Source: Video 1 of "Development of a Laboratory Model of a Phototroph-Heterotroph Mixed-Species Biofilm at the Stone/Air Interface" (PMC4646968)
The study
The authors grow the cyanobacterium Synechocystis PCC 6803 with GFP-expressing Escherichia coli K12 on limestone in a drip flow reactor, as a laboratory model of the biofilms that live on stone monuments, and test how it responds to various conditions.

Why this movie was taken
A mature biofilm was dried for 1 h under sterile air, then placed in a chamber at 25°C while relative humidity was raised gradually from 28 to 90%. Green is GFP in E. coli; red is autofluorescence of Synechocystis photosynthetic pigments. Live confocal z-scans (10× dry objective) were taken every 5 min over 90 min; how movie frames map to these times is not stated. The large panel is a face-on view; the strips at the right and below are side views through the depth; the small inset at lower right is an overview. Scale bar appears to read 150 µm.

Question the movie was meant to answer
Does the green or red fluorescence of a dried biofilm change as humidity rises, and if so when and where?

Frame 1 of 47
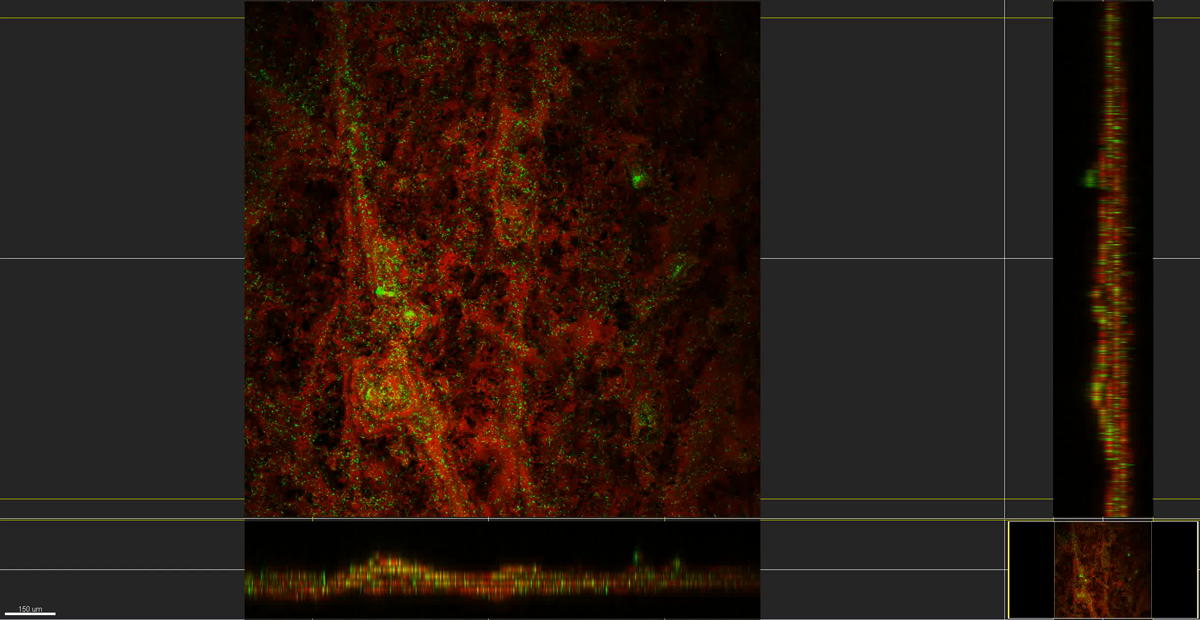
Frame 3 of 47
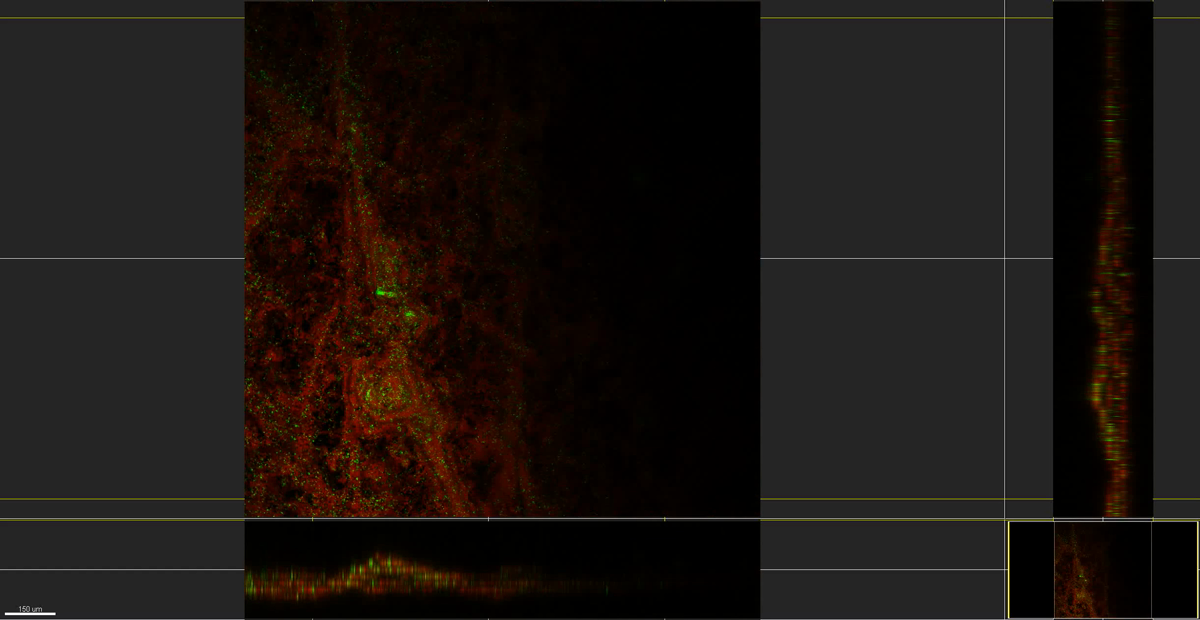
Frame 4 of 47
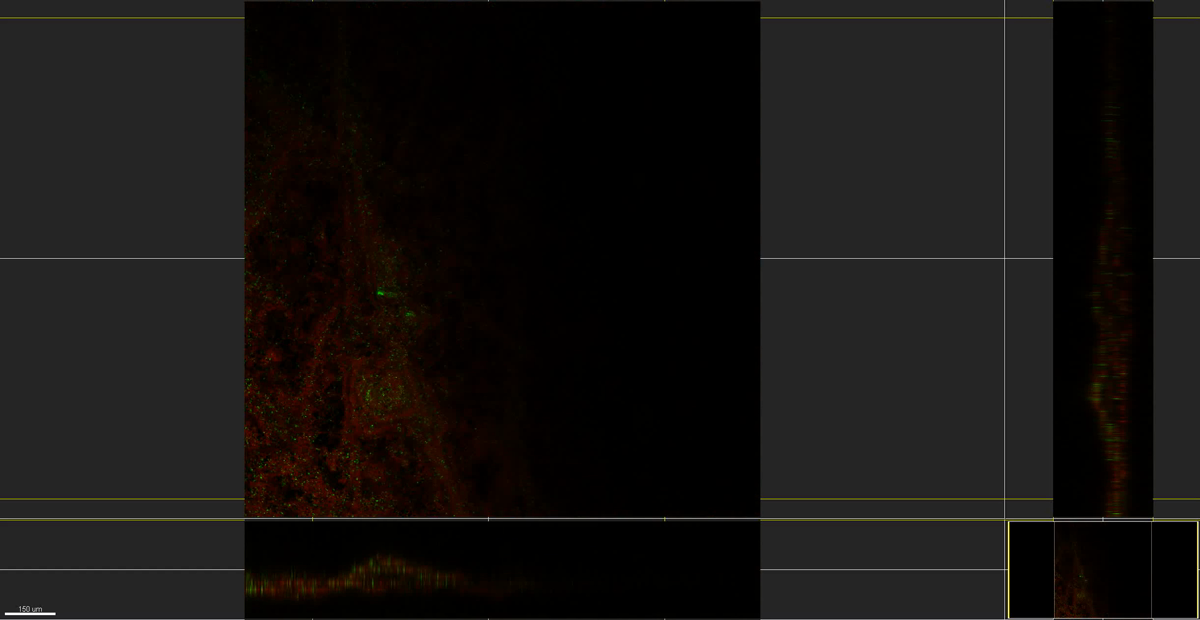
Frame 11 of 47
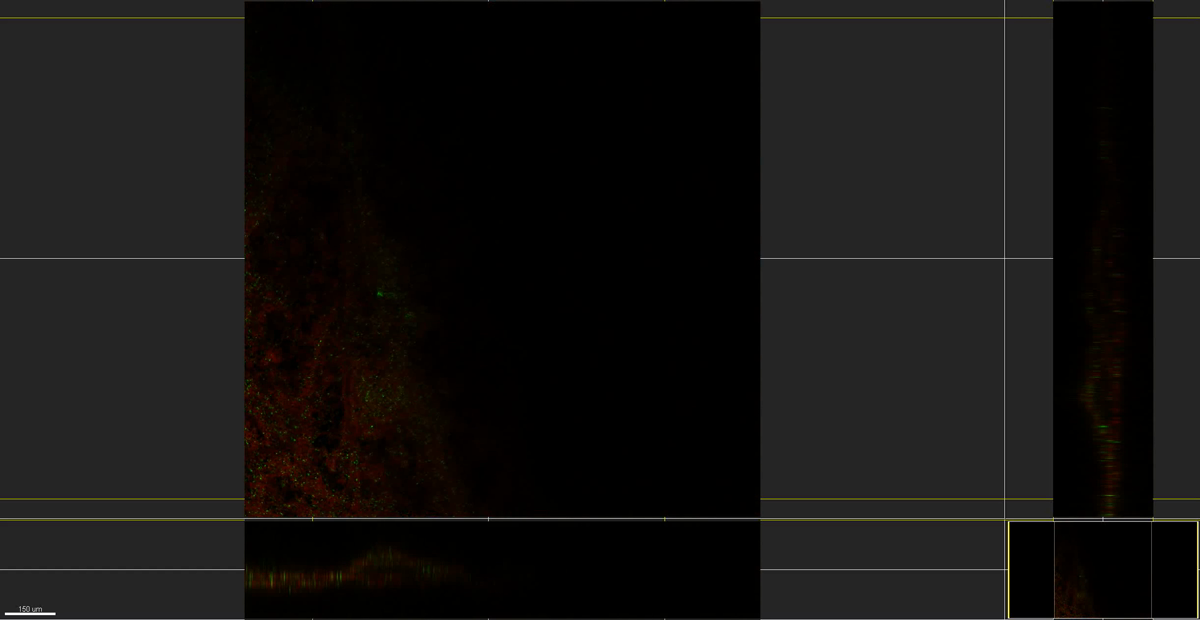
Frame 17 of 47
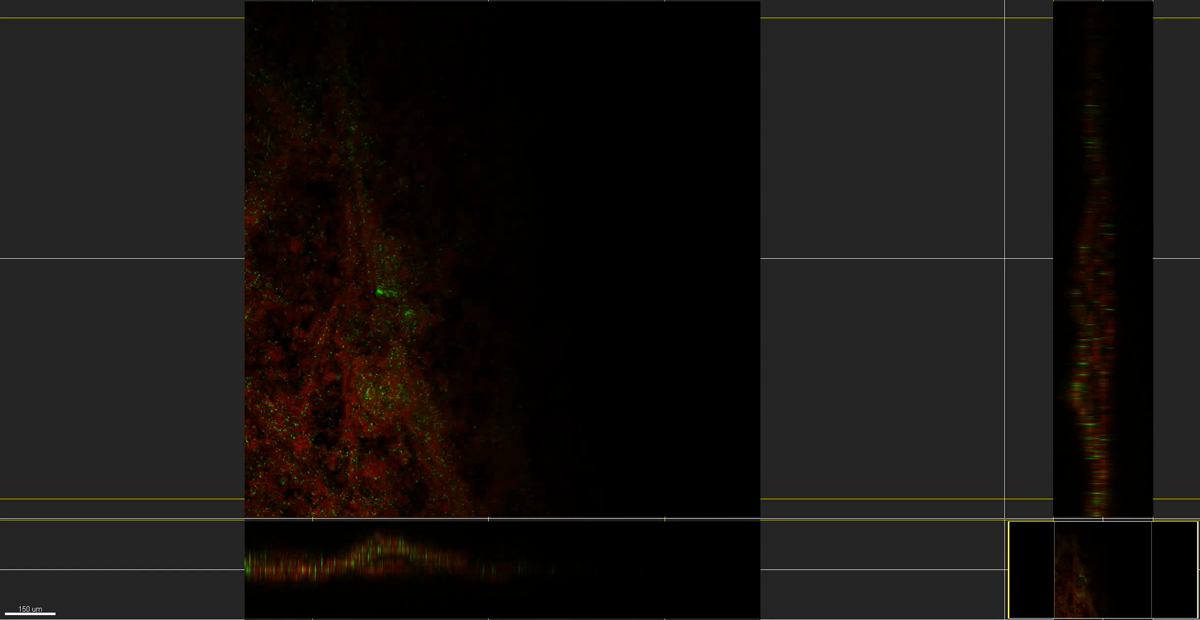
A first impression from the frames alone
Several E. coli clusters return with hollow or arc-like GFP outlines, not just the one in the notes. At the start the ridge clusters look like a solid bar and a solid spot, and the isolated cluster is a compact wedge. After recovery the bar looks bracketed or partly hollow, the spot becomes a bright arc, and the isolated cluster has a ring edge (seen). The ridge clusters keep this shape for many frames after the signal there has levelled off, so an imperfect light path over the isolated cluster alone does not explain it. The arc is recognisable by about frames 17-20, after the mat's shift toward the air. If real, water uptake may have loosened each microcolony's matrix, or GFP may have fallen in its core (inference). A changed optical section or aberration after the shift is the main alternative.

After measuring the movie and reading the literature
One bacterial clump looks rearranged after drying, rewetting
When a dried two-species biofilm regained its glow in humid air, just 1 of the 3 E. coli clumps said to have hollowed (and 1 of 109 bright green points measured) came back with a dark centre and brighter rim, so a general hollowing of clumps is not supported and the cause of the single case is untested.

Do E. coli microcolonies in a dried subaerial biofilm come back hollow as humidity rises? In this movie, no: 1 of the 3 named clusters, and 1 of 109 bright green peaks, changed that way. The tests that would give a cause (raw z-stacks, a matrix stain, a dry biofilm refocused by the same depth, a second field) cannot be run here.

After correct registration the mat is strikingly unchanged. Green fine structure correlates at 0.94 across the episode, and sites gaining and losing a dark core balance (38 and 37). Peak contrast is the same before and after (median 2.25 and 2.22), and 0 of 143 end-state peaks were hollow at the start.

The exception is the right lobe of the ridge bar. Its core was about twice its ring in frames 1-3, fell below it by frames 16-17, and ended at 0.73. Its tile is the least preserved of 260. Clipping and blur do not invert it. The lobe's total green did not fall, so this is a redistribution of signal in the image rather than a loss of GFP. The bar's left lobe returned solid. The spot kept its pattern (0.98). The isolated cluster had a dark pocket in frame 2, before the signal collapsed, although its fine detail differs later.

Timing links the change to the imaging. In frames 3-6 the lobe lost contrast like its 78 neighbours; it became exceptional only in frames 12-17. That is during and just after the whole stack moved about 18 pixels in depth (frames 10-14), near the 70% humidity mark if frames are 5 min apart (inferred). Altered sampling, tilt or refraction is therefore my leading explanation, at about 50%. Against it, the other 108 peaks went through the same step without inverting, and the panels look like projections, though that test is mixed. Local rearrangement of this lobe stays possible at 35-40%, but flat-mat thickness did not grow and the ridge measure is unstable.

The biocide movie is no replicate; as a dimming control it shows no net hollowing.

The source paper reports only mean fluorescence recovery. The nearest known result I opened is void formation by P. aeruginosa dispersal over days, which differs in cause and time. What remains new is one unexplained lobe in one rendered movie, which is weak evidence.

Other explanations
(a) Physical rearrangement or swelling of this one lobe: about 35-40%. For: sole inverted peak, lowest tile r, lobe green kept while the core halves (redistribution, not loss), bright area 145 (frame 1) to 169 px. Against: n = 1; left lobe, spot and 108 other peaks unchanged; flat-mat thickness 24 to 23 px; ridge 25 to 29-30 px but unstable (23 px in frames 24-28) and near the ~4 px depth sampling; bright area depends on brightness (117 px in frame 2).
(b) GFP loss, bleaching or death in cores: about 5-10%. Against: lobe mean green rises, left lobe recovers, peak contrast elsewhere unchanged (2.25 to 2.22). 
(c) Clipping, compression or blur alone: about 5%. May make the left lobe and spot look solid early and blur frames 4-14; cannot invert the unclipped right lobe.
Cell escape leaving voids is not supported: lobe green is not lost.

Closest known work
Nearest opened: PMC10746223 (passages): P. aeruginosa microcolonies form bagel-like central voids by dispersal over days in flow cells. Same look; different species, cause and time scale, and here green is not lost from the lobe. PMC4646968 (opened): same movie, mean fluorescence only. PMC4689872 (passages): desiccated mats regain chlorophyll within minutes and cyanobacteria migrate; no E. coli clusters. PMC6824842 (passages): microdroplets around bacterial aggregates on drying surfaces; makes local wetting plausible, does not test internal shape. PMC11358337 (passages): subaerial biofilm model, about 70% RH. Left as new: one E. coli lobe with a redistributed GFP pattern after drying and humid air, cause unknown. My searches found no such report, in titles and abstracts only.

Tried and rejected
Wrong-sign registration falsely gave texture r 0.05 and a misleading index; corrected by block matching and redone. A check site picks landed beside the ring. Global best-blur fit is weak in dim frames (r 0.77). Withdrawn: that early contrast loss (frames 4-6) shows the change preceded the depth step, since neighbouring peaks did the same. Rejected: that all ridge clusters hollowed.

